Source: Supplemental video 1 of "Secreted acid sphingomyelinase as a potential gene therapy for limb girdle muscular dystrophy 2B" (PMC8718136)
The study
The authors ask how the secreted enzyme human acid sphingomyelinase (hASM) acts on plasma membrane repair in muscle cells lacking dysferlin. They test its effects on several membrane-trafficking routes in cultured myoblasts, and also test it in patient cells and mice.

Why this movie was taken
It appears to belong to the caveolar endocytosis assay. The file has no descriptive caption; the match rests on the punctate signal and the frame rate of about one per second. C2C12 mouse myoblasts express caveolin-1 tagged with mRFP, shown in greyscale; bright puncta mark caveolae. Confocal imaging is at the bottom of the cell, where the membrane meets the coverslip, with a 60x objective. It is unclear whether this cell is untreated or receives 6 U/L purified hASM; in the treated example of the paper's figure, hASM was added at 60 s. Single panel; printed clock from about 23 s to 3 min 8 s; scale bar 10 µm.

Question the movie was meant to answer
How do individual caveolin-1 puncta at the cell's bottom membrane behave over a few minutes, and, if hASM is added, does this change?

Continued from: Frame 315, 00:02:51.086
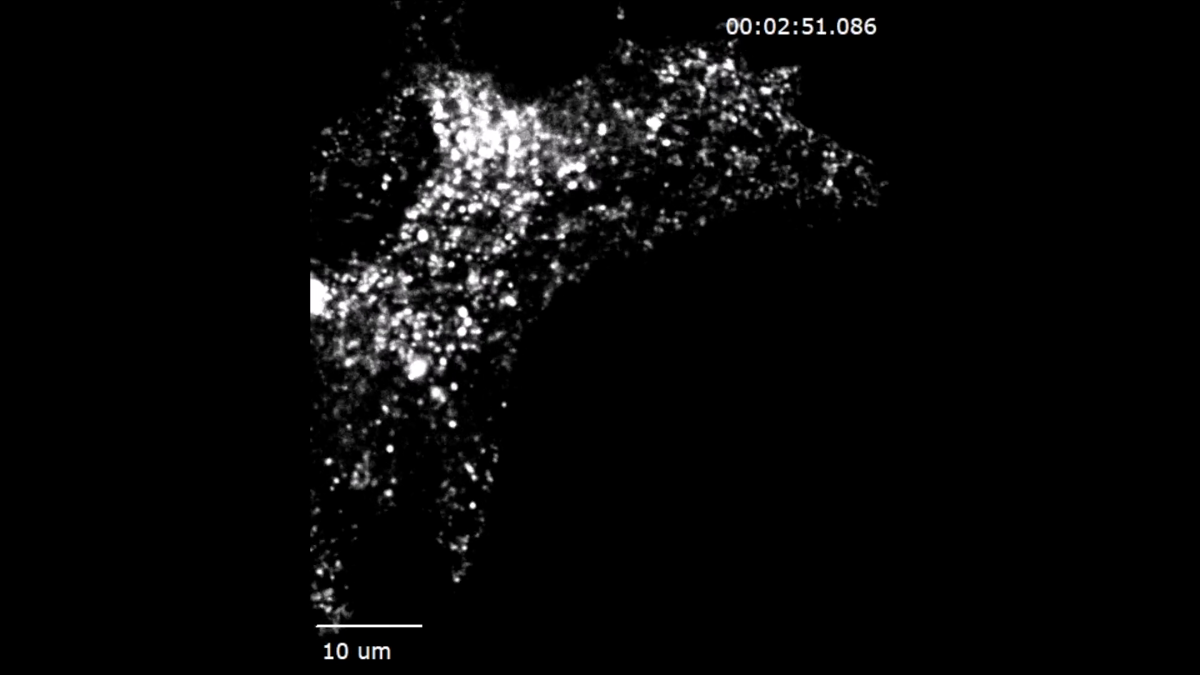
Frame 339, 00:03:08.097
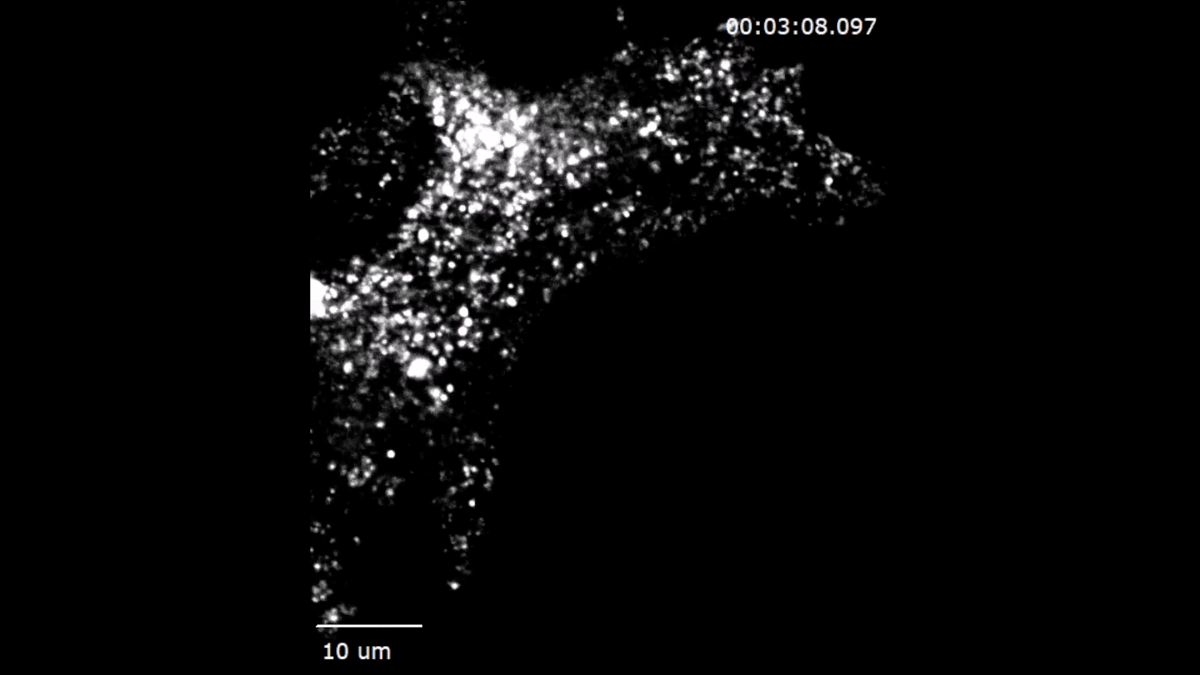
The myoblast pulls its rounded carrier body apart again. The body grows irregular from about 2:53, stretches by 2:59, then resolves into two main puncta about 1 µm apart at 3:03-3:05, which touch again by 3:06-3:08. Fusion, which I left open last time, is now less likely than a tethered endosome cluster, although a dividing endosome could look similar. The third carrier stops creeping inward at about 2:53 and turns outward by about 1 µm, and by 3:08 it lies with several other large carriers within a few micrometres on the body's side facing the perinuclear store. This stretch of the arm probably acts as a temporary docking site.

Three closely spaced puncta in the lower body keep their arrangement throughout, as do the large cluster and the pair beneath the nucleus, as expected for anchored caveolin.

By the end, mobile carriers and anchored puncta coexist as at the start, while total caveolin signal has fallen to about half. In an untreated cell this loss cannot be an hASM effect; bleaching, focus drift and resting endocytosis all remain possible.

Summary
This untreated C2C12 myoblast holds caveolin-1-mRFP in at least two behaviours: puncta that stay put, probably anchored caveolae or clusters, and large mobile carriers, probably endosomes near the perinuclear store. Carriers were already regrouping within seconds at 23-31 s. Two paused side by side (34-66 s) while drifting slowly apart; the outer one can be followed, with some uncertainty from crowding, to 1:58. There it met a carrier coming outward; the two touched by 2:00, were resolved again from 2:13, parted to over 2 µm by 2:27, met again by 2:38 and came apart at 3:03. A third carrier ran outward (2:30-2:39), inward (to about 2:52) and outward again. Reversible tethering between runs fits this better than fusion. In U2OS cells, caveolin-1 vesicles likewise either dwell or run along actin and then dwell [PMC8800513], so actin as well as microtubules could carry them. A caveolin-rich band below the store smoothed by 1:20, shortened by 1:48, lengthened again by 2:04, compacted by 2:18 and broke into puncta by 2:25. A large lower-body cluster held its place throughout. Total signal fell to about half, fastest at the start. No single uptake event could be identified.

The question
The movie answers the baseline half. Its title card reads untreated, so it shows how caveolin behaves without hASM: stable puncta in the lower body and beneath the nucleus, beside carriers that move, pause, meet and separate (clearest at 1:48-3:08). The pace of rearrangement does not change from beginning to end. Puncta are sparser at 3:08 than at 23 s, and since no enzyme was given, this loss is what bleaching, focus drift and resting endocytosis produce; a similar loss after hASM would not by itself show uptake. In the paper's companion movie of a treated cell, enzyme is marked at about 1:01, and overall rearrangement and thinning look no greater than here (about one third of signal lost from 23 s to 3:02, against about half). That is one cell each, with different fields and clipped display, so it does not exclude a rise in endocytosis; counting single puncta leaving the membrane is needed. Most single caveolae here are too crowded for that.

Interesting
1. Caveolin at the cropped edge below the nucleus forms a saturated body that more than doubles in area, from about 1.5-2 µm² at about 1:00 to nearly 4 µm² at 3:08, while most other regions dim. Uniform bleaching cannot explain this; inward delivery or a large endosome moving into focus could. Confidence: high for the change, low for the cause. Test: wider z-stacks with Rab5, LAMP1 and Golgi markers.

2. The caveolin rows beneath the nucleus, clear at 23-48 s, are largely gone by 1:48, leaving scattered puncta. Signal there falls to under 40%, but the thin lower processes lose as much, so bleaching or a focus shift may explain it without caveolae along actin fibres disassembling or flattening. Confidence: high for the loss, low for the cause. Test: TIRF of caveolin-1, cavin-1 and LifeAct with focus lock.

3. The arm's outer lobe reaches about 2.5 µm farther by 3:08, while the lower process on the concave side loses nearly 2 µm of its visible width. The cell may be shifting its adhesion without any treatment, which would redistribute caveolin without endocytosis. Confidence: moderate for the lobe, which advances despite dimming; low for the narrowing, since dimming blurs edges. Test: a membrane dye plus paxillin, with and without hASM.

